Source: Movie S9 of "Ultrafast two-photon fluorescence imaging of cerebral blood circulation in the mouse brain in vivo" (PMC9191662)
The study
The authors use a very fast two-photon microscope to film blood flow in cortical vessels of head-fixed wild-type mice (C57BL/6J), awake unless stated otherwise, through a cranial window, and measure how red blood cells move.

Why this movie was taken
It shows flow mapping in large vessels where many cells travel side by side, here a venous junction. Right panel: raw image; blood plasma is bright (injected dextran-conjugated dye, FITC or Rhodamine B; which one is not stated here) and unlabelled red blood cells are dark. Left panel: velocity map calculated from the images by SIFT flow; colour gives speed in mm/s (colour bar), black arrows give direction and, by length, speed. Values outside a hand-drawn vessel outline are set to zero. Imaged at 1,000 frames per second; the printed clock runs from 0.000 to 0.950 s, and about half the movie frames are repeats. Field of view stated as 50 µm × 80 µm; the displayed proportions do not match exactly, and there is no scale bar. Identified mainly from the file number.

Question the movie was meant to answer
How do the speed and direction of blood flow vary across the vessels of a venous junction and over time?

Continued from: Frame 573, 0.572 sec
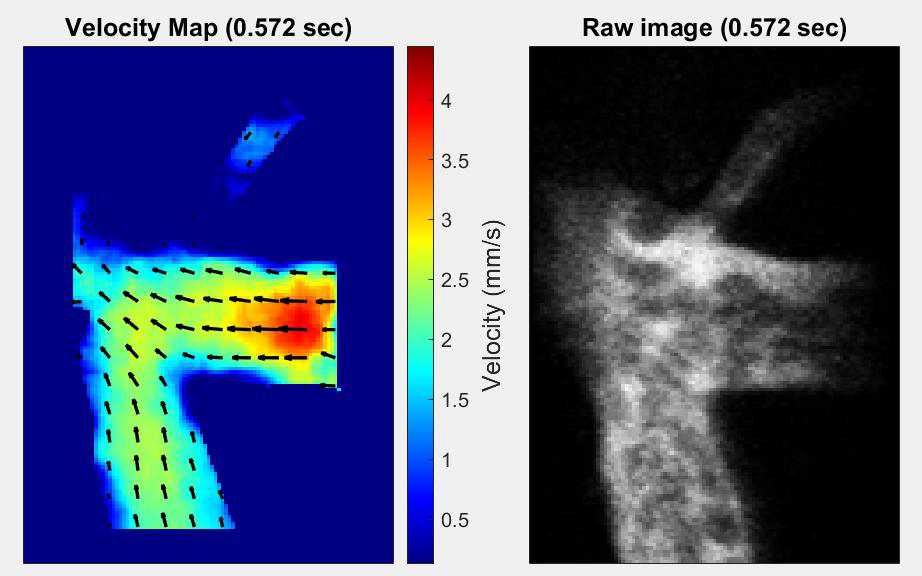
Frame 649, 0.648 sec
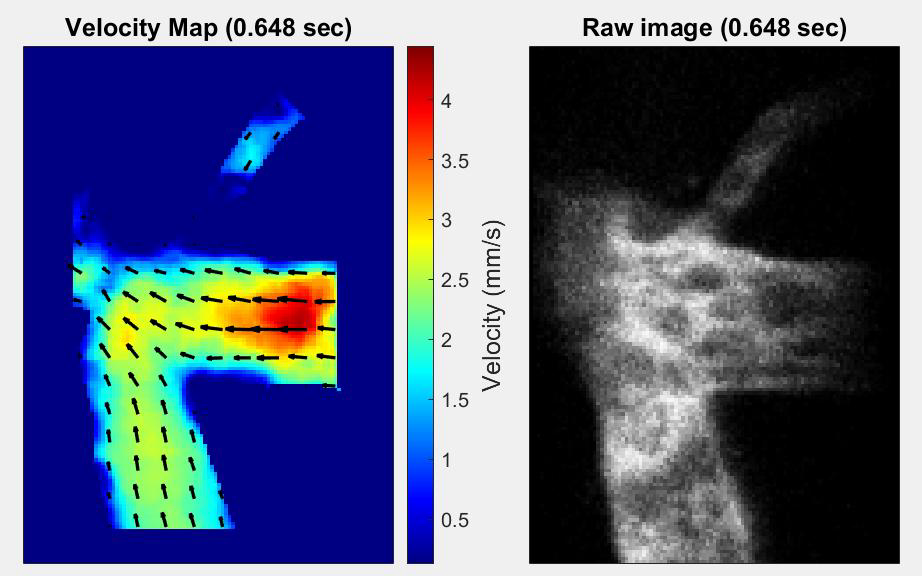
The eighth pulse lifts all the inlets, one of the strongest beats so far. From a trough near 0.60–0.61 s to a crest near 0.63–0.65 s, cells quicken from about 3.8 to 4.25 mm/s in the right core, 2.2 to 2.4 in the lower tributary and 1.9 to 2.2 in the side branch. Blood entering the junction rises from about 2.3 to 2.6 and reaches 2.8 by the outer wall, so the added inflow carries downstream. The crest follows the last by about 90 ms. The side branch's large recovery on the map, from about 1.2 to 1.7 mm/s, is mostly tracking returning as plasma re-enters it, since its cells had not slowed below about 1.9.

Cell supply varies in both streams. A hooked plasma band rounds the inner corner at 0.596 s, and an oblique seam returns by 0.648 s. Then plasma also encircles a darker area in the upper lower tributary, probably a red cell or small cluster, with a cell-rich band behind it. The plasma layer at the side-branch wall thins again by 0.648 s, as discrete dark cells pass close beneath it.

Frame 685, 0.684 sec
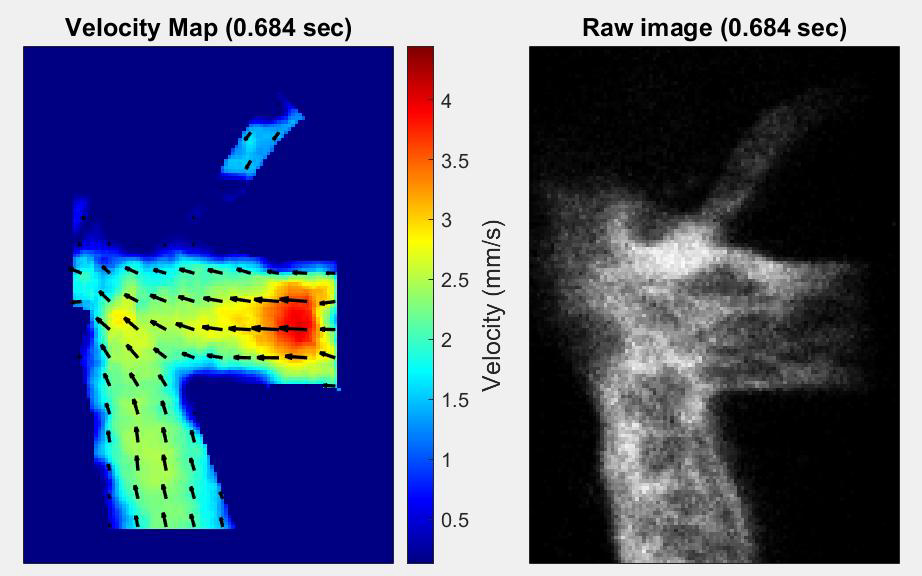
Every inlet slows after the strong crest near 0.65 s. By 0.684 s cells fall from about 4.25 to 3.85 mm/s in the right core, 2.4 to 2.3 in the lower tributary and 2.0 to 1.6 in the side branch, and blood entering the junction drops from about 2.6 to 2.3. The fall reaches both ends of the right stream, as a real loss of inflow requires, and it involves the smaller branches too, so it is the ebb of the same pulse. The map shows only a slight fall because it averages over much of the beat.

At 0.666 s the plasma seam runs unbroken from the inner corner across the junction to the side-branch wall, the clearest sign yet of two streams flowing side by side. The plasma layer at that wall then thickens again. In the lower tributary, plasma arches downstream around dark cells at 0.660 s, fitting a faster centre, and by 0.684 s dark, cell-sized areas follow one another between plasma-rich margins.

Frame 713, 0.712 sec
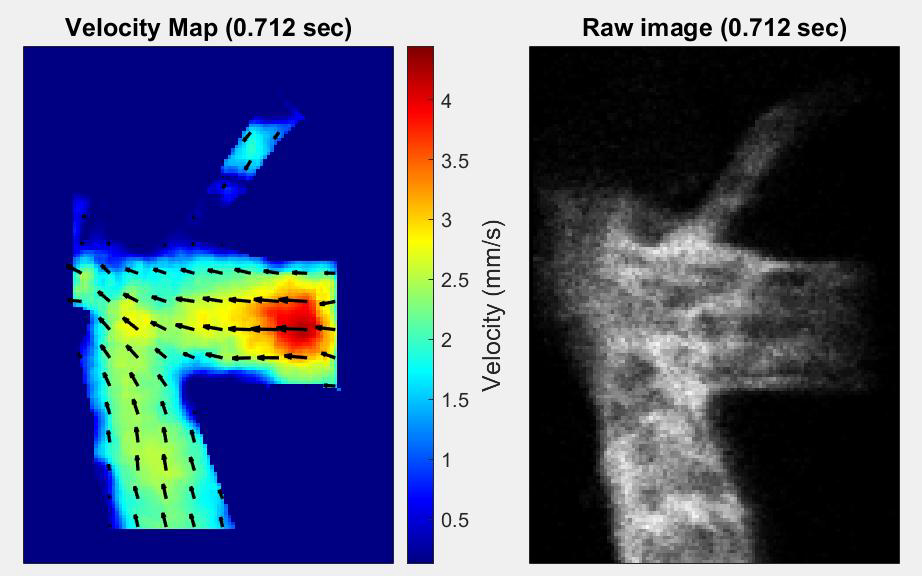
Inflow turns upward again after a trough near 0.69 s, starting the ninth pulse. Cells in the right core recover from about 3.8 to 4.05 mm/s, blood entering the junction from about 2.2 to 2.4 and the side branch from about 1.55 to 1.65. The lower tributary scarcely responds, staying near 2.3, so this beat starts weakly there. The trough comes about 85 ms after the previous one, as the rhythm predicts. The map lets the side branch rise further, to about 1.7–1.9 mm/s, but its cells have not yet reached that.

A dark cell about 5 µm wide rides in the plasma layer by the side-branch wall at 0.692 s. It reappears at the branch mouth 6 ms later, some 8 µm on, narrower and more oval, as a red cell tilting in wall shear would look. That is about 1.3 mm/s, well below core speed. The plasma layer then thins by 0.704 s, while the seam from the inner corner re-forms by 0.712 s.

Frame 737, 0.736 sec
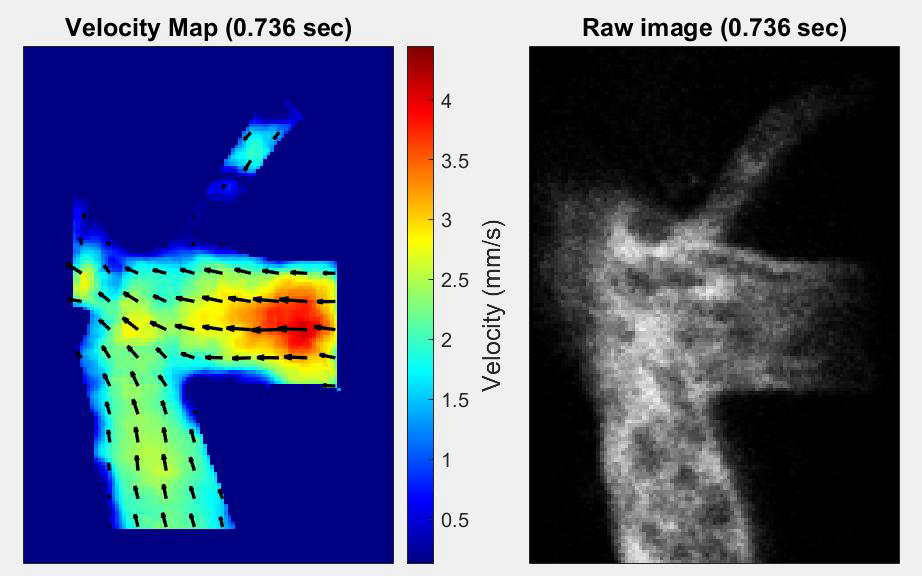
The ninth pulse crests near 0.73 s, about 85 ms after the strong one before it, so the cadence holds although this beat is weaker. Cells peak near 4.1 mm/s in the right core and 2.65 near the junction's outer wall, and the side branch climbs from about 1.65 to 2.0; the lower tributary stays near 2.3 without a clear crest. Unequal responses like this show that the branches do not transmit every beat alike, perhaps because the resistance feeding each one varies.

The lower tributary delivers two plasma-rich parcels in quick succession. The first advances about 8 µm between 0.716 and 0.720 s, or roughly 2 mm/s as mapped, and spreads across the junction by 0.724 s. The second follows, and plasma forms a bent band near the inner corner at 0.728 s. Cell-rich blood then arrives, with several round dark cells about 5 µm wide separated by thin plasma gaps by 0.736 s. Speed in this branch barely changes, so these swings in cell content are probably set upstream.

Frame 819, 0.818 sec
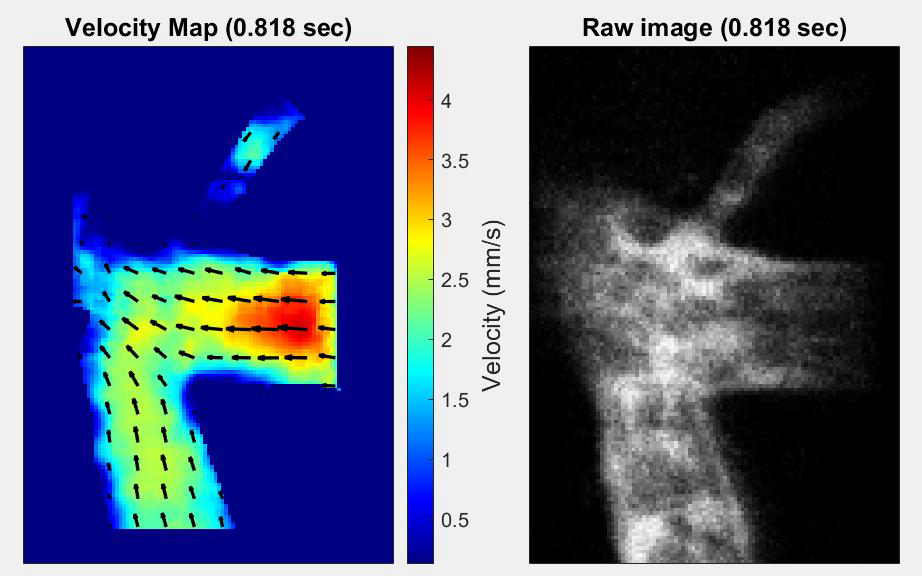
All the inlets slow and then rebound on the tenth pulse. Near 0.78 s cells fall to about 3.75 mm/s in the right core and 2.25 in the lower tributary, and blood entering the junction reaches its slowest, about 2.1; by 0.81–0.82 s they regain about 4.1, 2.45 and 2.6. The side branch swings from about 1.75 to 2.2, among its fastest values. The crest comes about 85 ms after the last, in step across branches. The map exaggerates the dip, taking the right core down to about 3.4 mm/s, whereas its cells slow no more than in other troughs, so part of that is tracking loss.

Round cells about 5 µm wide, ringed by plasma, crowd the junction at 0.750 s, and the oblique seam from the inner corner returns at 0.776 s. By 0.818 s the lower tributary carries alternating plasma-rich and cell-rich bands roughly 10 µm apart, probably small red-cell clusters delivered in succession from upstream branches.

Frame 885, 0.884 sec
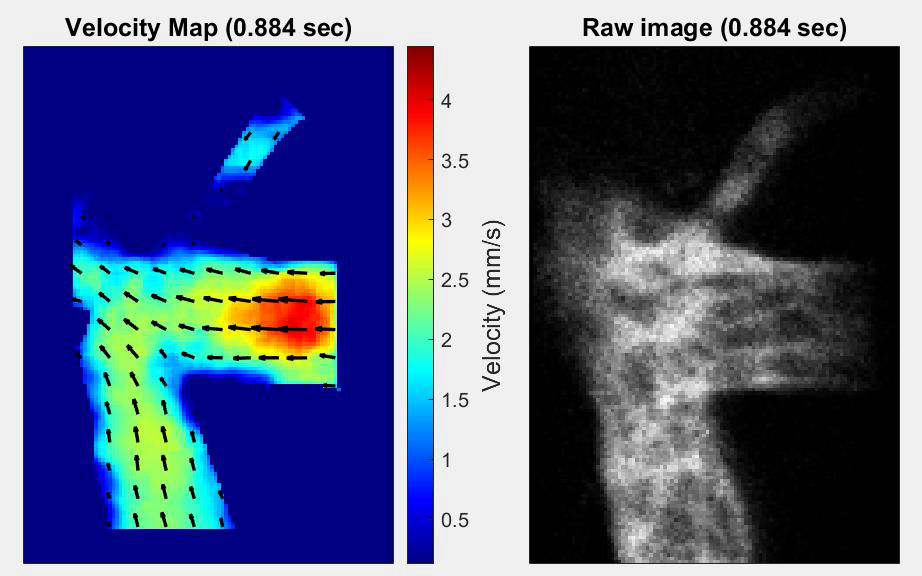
Inflow ebbs from the tenth crest and begins to recover. Cells in the right core slow from about 4.1 to 3.75 mm/s by 0.87 s, then regain about 4.0 by 0.884 s; the lower tributary goes from about 2.4 to 2.3 and starts back, and the side branch falls from about 2.2 to 1.75. The side branch and right tributary crested together near 0.82 s and now slow together. The map puts the right core's peak later, at 0.840–0.852 s and near 4.2–4.3 mm/s, because it averages across the beat and is still recovering from poor tracking.

Plasma gathers at the inner corner at 0.828 s, and by 0.884 s it reappears there with a separate oblique band deeper in the junction. A round dark cell about 5 µm wide passes near the side-branch mouth at 0.872 s. Flow-aligned dark streaks in the right tributary are probably sheared, edge-on or motion-blurred red cells.

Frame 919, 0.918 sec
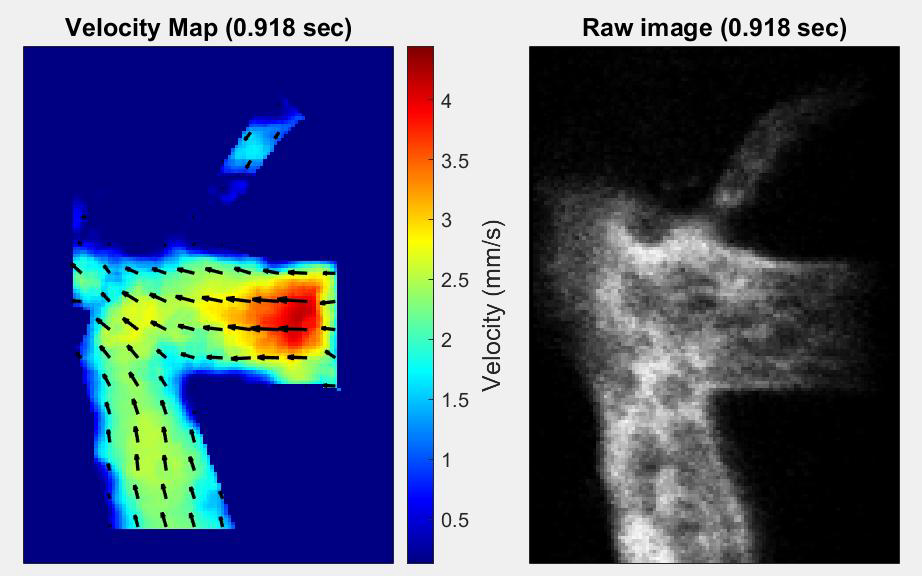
The eleventh shared pulse arrives, about 90 ms after the tenth. Near 0.90–0.92 s cells crest at about 4.15 mm/s in the right core and 2.4 in the lower tributary, and the side branch rises from about 1.8 to 1.9. Blood entering the junction climbs from about 2.4 to 2.6 and near the outer wall to 2.7, so the added inflow is real. The map lets the side branch drift down to about 1.5–1.7 mm/s, but its cells do not slow; the branch dims from about 0.89 s as cells displace plasma, which degrades tracking. The slower strip at the right tributary's upstream end is probably also tracking loss, at the image border.

At 0.896 s the oblique plasma seam runs from the inner corner, with a round, plasma-ringed dark cell beside it. By 0.918 s another cell, about 5 µm wide, passes the same corner, and a plasma slug enters along the lower tributary's outer wall.

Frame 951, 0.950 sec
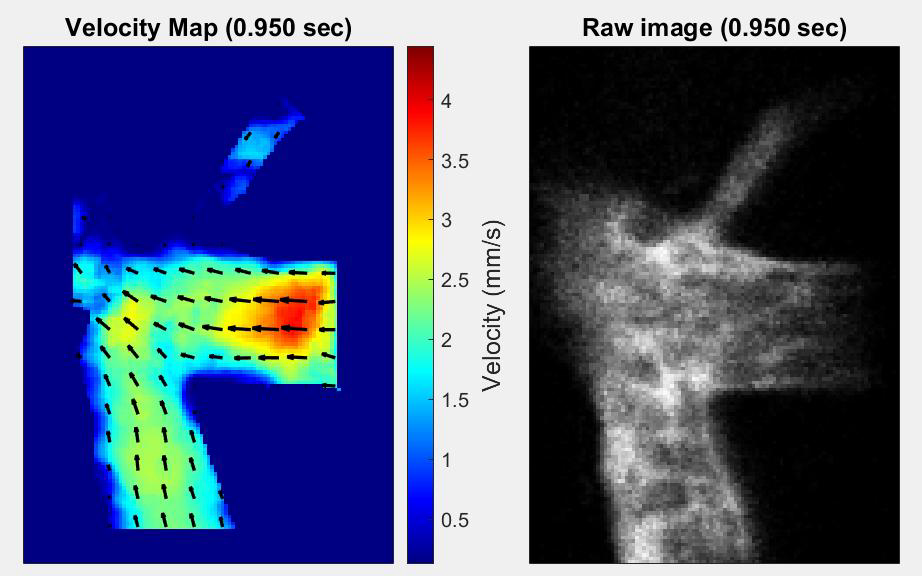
The large inlets ease from the eleventh crest as the recording ends. Cells slow from about 4.0 to 3.9 mm/s in the right core and from 2.45 to 2.35 in the lower tributary, and blood entering the junction falls from about 2.6 to 2.4. Plasma refills the side branch by about 0.922–0.928 s, where cells keep moving at about 1.8–1.95 mm/s, so the map's lower value there is a tracking error.

The plasma slug by the lower tributary's outer wall moves up, spans the lumen ahead of a sharp cell-rich edge at 0.928 s, and probably reaches the junction by 0.934 s, at about 2 mm/s as mapped. The seam then re-forms, while round, plasma-ringed cells fill the lower tributary by 0.950 s.

Across the record, speed differs steadily between branches and from wall to centre, and it pulses by about a tenth roughly every 85 ms in every inlet, without ever visibly reversing. That rate and synchrony make a damped heartbeat the best explanation, although no pulse recording confirms it.

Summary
Cortical venules drain capillary blood, and this junction merges two large tributaries and a slower side branch under low pressure. Labelled plasma outlines dark red cells, whose motion gives the speed. Throughout 0–0.950 s the streams converge toward a poorly focused, probable outlet without visible reversal. Blood from the right tributary slows on entering, from about 4 mm/s at its core to about 2.4, probably because the lumen widens or the vessel changes depth.

Every inlet pulses together. Eleven crests, near 0.05, 0.13, 0.22, 0.30, 0.39, 0.47, 0.56, 0.65, 0.73, 0.82 and 0.905 s, are about 85 ms apart, or 11.6 per second. Cells swing between roughly 3.7 and 4.2 mm/s in the right core, 2.2 and 2.4 in the lower tributary and 1.7 and 2.2 in the side branch, while lumen widths stay constant. The velocity map pools about 50 ms, so it roughly halves these pulses, and it sometimes loses the side branch and the outflow.

Cell supply varies irregularly: plasma slugs and cell clusters alternate within milliseconds, and an oblique plasma seam repeatedly forms from the inner corner, for example at 0.666 s.

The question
The movie answers it for this plane. Speed is highest in the right core, intermediate in the lower tributary and lowest in the side branch (about 1.8 mm/s by its cells, less on the map), and it falls toward the walls (0.000, 0.238 and 0.950 s). Both large streams turn toward the same outlet, and their directions barely change. Over time, speed rises and falls by about 10% with each pulse in the right tributary, somewhat less in the lower one and a little more in the side branch, nearly in step; beats near 0.56 and 0.73 s are weaker. The map's slow rise of the right core to 4.2 mm/s at 0.474 s, its deep dip at 0.776–0.792 s, the side-branch minimum at 0.58–0.60 s and the stalled outflow pockets are not matched by the cells and are largely tracking effects. One plane in under a second cannot give total flow.

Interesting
1. The pulse matches a heartbeat. Venous flow in awake mice keeps a pulsatility index near 0.09, against up to 0.21 in arteries (PMC12822393), much like the swing here, and this study's arteriole and another venous junction also pulse, at about 9.4 per second. I am confident of the rhythm, fairly confident of its cardiac origin. Simultaneous ECG would settle it.

2. The plasma seam lies where the streams meet (0.140, 0.406, 0.666 and 0.896 s) and is brighter than the blood on both sides in about two thirds of frames. Cell-poor wall layers may join there, leaving the streams poorly mixed. I am confident of its recurrence, moderately of its origin. Imaging several depths and labelling some red cells would test whether cells cross it.

3. Cell content swings without matching changes in lower-tributary speed (0.716–0.736 and 0.928–0.950 s), and shows no beat there. Upstream branches may deliver red cells in clusters, making local cell supply uneven under a regular pulse. I am confident of the swings, unsure of their source. Imaging feeding branches simultaneously and counting labelled cells would test this.

